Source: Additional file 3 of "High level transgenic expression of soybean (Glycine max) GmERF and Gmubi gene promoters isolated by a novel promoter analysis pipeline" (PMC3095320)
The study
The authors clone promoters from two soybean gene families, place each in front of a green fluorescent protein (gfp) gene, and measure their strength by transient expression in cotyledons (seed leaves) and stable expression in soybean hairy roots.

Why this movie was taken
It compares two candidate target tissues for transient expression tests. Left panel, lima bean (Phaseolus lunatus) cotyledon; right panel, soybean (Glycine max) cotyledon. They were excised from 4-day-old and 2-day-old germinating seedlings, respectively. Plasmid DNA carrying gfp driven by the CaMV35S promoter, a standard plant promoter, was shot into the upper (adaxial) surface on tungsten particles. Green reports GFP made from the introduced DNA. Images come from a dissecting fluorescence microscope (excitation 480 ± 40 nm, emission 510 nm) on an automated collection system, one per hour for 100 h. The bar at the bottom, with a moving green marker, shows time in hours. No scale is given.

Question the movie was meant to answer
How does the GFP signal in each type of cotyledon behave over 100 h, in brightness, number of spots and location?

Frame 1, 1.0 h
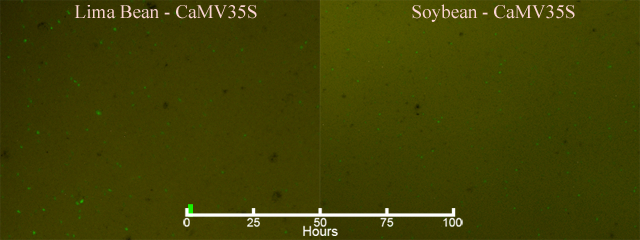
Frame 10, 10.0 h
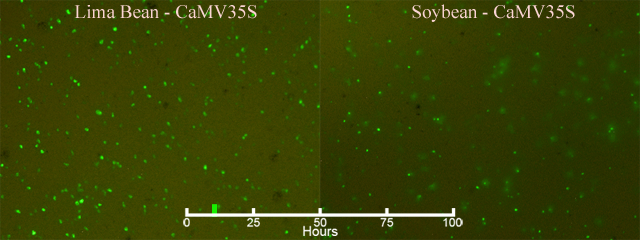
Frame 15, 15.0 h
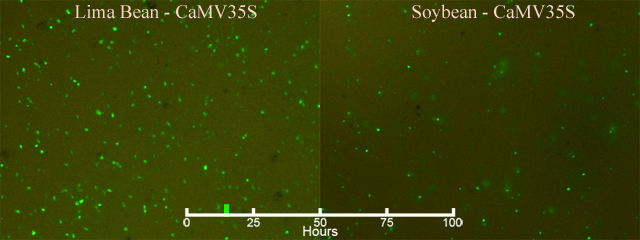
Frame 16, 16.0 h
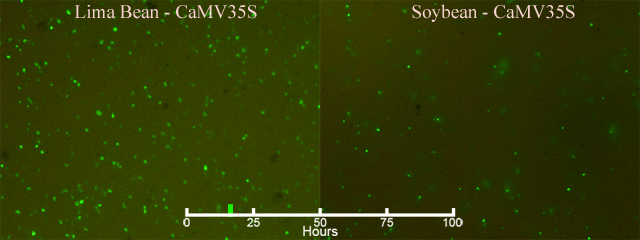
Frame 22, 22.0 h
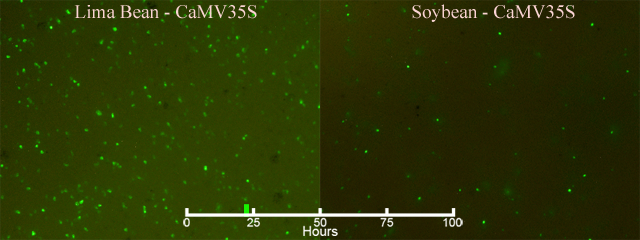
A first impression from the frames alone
In both species the longest-lasting expressers are slow or late risers, not the first to glow. Seen: lima bean's three brightest final cells were still rising or level between 22 and 34 h, and one became visible only after 10 h. The close-up shows a soybean parallel: the longest-lived cell is barely visible at 6 h, sharp by 9 h and among the brightest from 15 h. A nearby sharp cell already present at 1-3 h peaks earlier and fades sooner, and another early cell becomes a halo. Brightness at 1 h therefore poorly predicts duration. Inference: DNA may enter the nucleus late or desorb slowly from tungsten, gentler hits may do less damage, or some cells may escape silencing; rare integration is also possible. Choosing survivors after the fact could exaggerate the pattern.

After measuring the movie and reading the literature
Cells that brighten slowly tend to glow longest
After DNA is shot into bean seed leaves, 24 of the 26 cells still glowing at 90 hours were slower than average to brighten; the link is strong in the soybean leaf filmed and weak in the lima bean leaf, and its cause is untested.

First, the limits. This is one movie, apparently one cotyledon per species, with no repeat. The tests that would identify a cause (a GFP that cannot leak, a short-lived GFP, a silencing suppressor, particle position, a damage marker) cannot be run on it.

When DNA-coated particles hit a seed leaf, many cells light up and then fade. The first reader noticed that the last ones alight rose late. I tracked 197 lima bean and 110 soybean cells. Of those last seen at 90 h or later, 16 of 18 in lima and 8 of 8 in soybean were slower than the median to reach half of their peak. The named lima cells peak at 29, 35 and 56 h. The named soybean cell peaks near 28 h but is already clear at 5-6 h.

The wording must be narrowed. Five of these 26 survivors were already visible at 1 h, and being visible at 1 h does not significantly lower the chance of reaching 90 h in either species. In lima, early cells even last a little longer by median, because they are brighter. Most of the slowest cells do not reach 90 h. What holds is slow rise, not late first light.

Choosing survivors does not create it: with all 90-h cells removed, half-rise time still goes with a longer fall from each cell's own peak (partial rho 0.23 lima, 0.41 soybean). Saturation, assumed display gamma, position and crowding do not remove it. A start-up delay explains most of the relation with last-seen time; lima hardly exceeds it, soybean does.

The species differ. In lima, slow cells keep a longer plateau, then decay at the usual rate, which suggests longer production. In soybean, falls form two groups near 7 and 19 h; 13% of 46 cells visible at 1 h fall slowly, against 71% of 17 appearing from 5 h. Within each group the relation is weak. Leakage into neighbours, shown in the paper, probably contributes, yet visible halo relates only weakly to loss. Fitted rate constants disagree with measured times, and I do not rely on them.

The source paper describes pooled curves and spreading, not the fate of each cell. Its Figure 2 gives mixed support: some late soybean survivors, but early-bright lima ones. The nearest paper opened, PMC12638942, reports staggered appearance and decline of single bombarded cells. The cell-by-cell link is what remains new; its cause is unknown.

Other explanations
1. Survivor choice: rejected as the whole answer. The relation holds with all 90-h survivors removed, and top-10 survivors rise later than peak-matched cells: 9.4 vs 4.2 h (lima, p<1e-4), 9.0 vs 6.0 h (soybean, p=0.04; top 5 not significant, p=0.085).
2. Brightness: the main predictor of last-seen time in lima (0.74). It cannot explain the fall relation there, since peak and half-rise are unrelated (-0.06).
3. Later start, later end: accounts for most of the last-seen relation; shuffle predicts 0.19 [0.11-0.26] vs 0.28 seen, and 0.53 [0.43-0.64] vs 0.73 seen. Lima barely exceeds it.
4. Leak or death cutting the peak short, making the rise look fast: likely contributor in soybean. First detection, fixed earlier, still relates to fall (0.45, p=1e-6, peak and halo fixed), also in the 42 least-halo cells (0.64, p=6e-6); halo vs fall is weak (-0.18, p=0.06). In least-halo lima cells onset vs fall is not significant (0.19, p=0.10).
5. Slower GFP turnover: fits soybean (fitted rise and decay rates go together oddly: -0.38, i.e. fast rise with SLOW fitted decay, a check, which is opposite to this rival and to my reading; the two fitted parameters trade off, so I rely on measured times, where half-rise vs late rate is -0.46). Lima fit likewise -0.16. About 10%.
6. Silencing escape about 15%, untested. 7. Integration under 5%, untested.
8. Drift, focus, position, local background, width, crowding: controlled or tracked; relation stays at 0.23 and 0.46, crowding unrelated. Hourly bleaching is shared by all cells and would not rank them. Unknown display scaling makes rates relative.

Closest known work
PMC12638942 (opened, passages) is nearest: single plant cells after bombardment; 35S luciferase spots appear within 1 h, increase after 12 h, then decline; reporter dose per nucleus is said to vary. Same: staggered appearance and decline. Differs: luciferase in Arabidopsis and duckweed; the passages read do not relate a cell's start to its end. 
PMC3095320 (source, opened): same movie, pooled behaviour and soybean diffusion. 
PMC5091777, PMC6419578 (opened, passages): lima bean assay, pooled 100-h profiles. 
PMC4169511 (abstract only): model of mRNA delivery timing.
Left as new: the cell-by-cell link between slow rise and slow loss. Ten searches found no report; closed papers on lima bean GFP from the same laboratory could not be read.

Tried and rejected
Against or null: raw onset vs duration in lima (-0.08); visible-at-1-h vs 90-h survival in either species (p=0.07, 0.46); survival to 80 h likewise (p=0.69, 0.19). Lima cells visible at 1 h actually outlast the rest by median (66 vs 59 h, p=0.003), being brighter; soybean ones are shorter (20 vs 28 h, p=0.001). Lima half-to-quarter fall unrelated (0.03). Soybean retention from 30 to 50 h vs early fraction: none (0.08, n=26). Broad-profile soybean cells: 0.21, p=0.11. Local crowding as cause: none. Fitted rates run opposite to the measured times. A timer pixel at (222,461) was a false survivor and was removed. At least one soybean survivor, (34,499), has a trace with an early step and may merge two cells. The 8-14 h retention test is confounded by cells still rising.

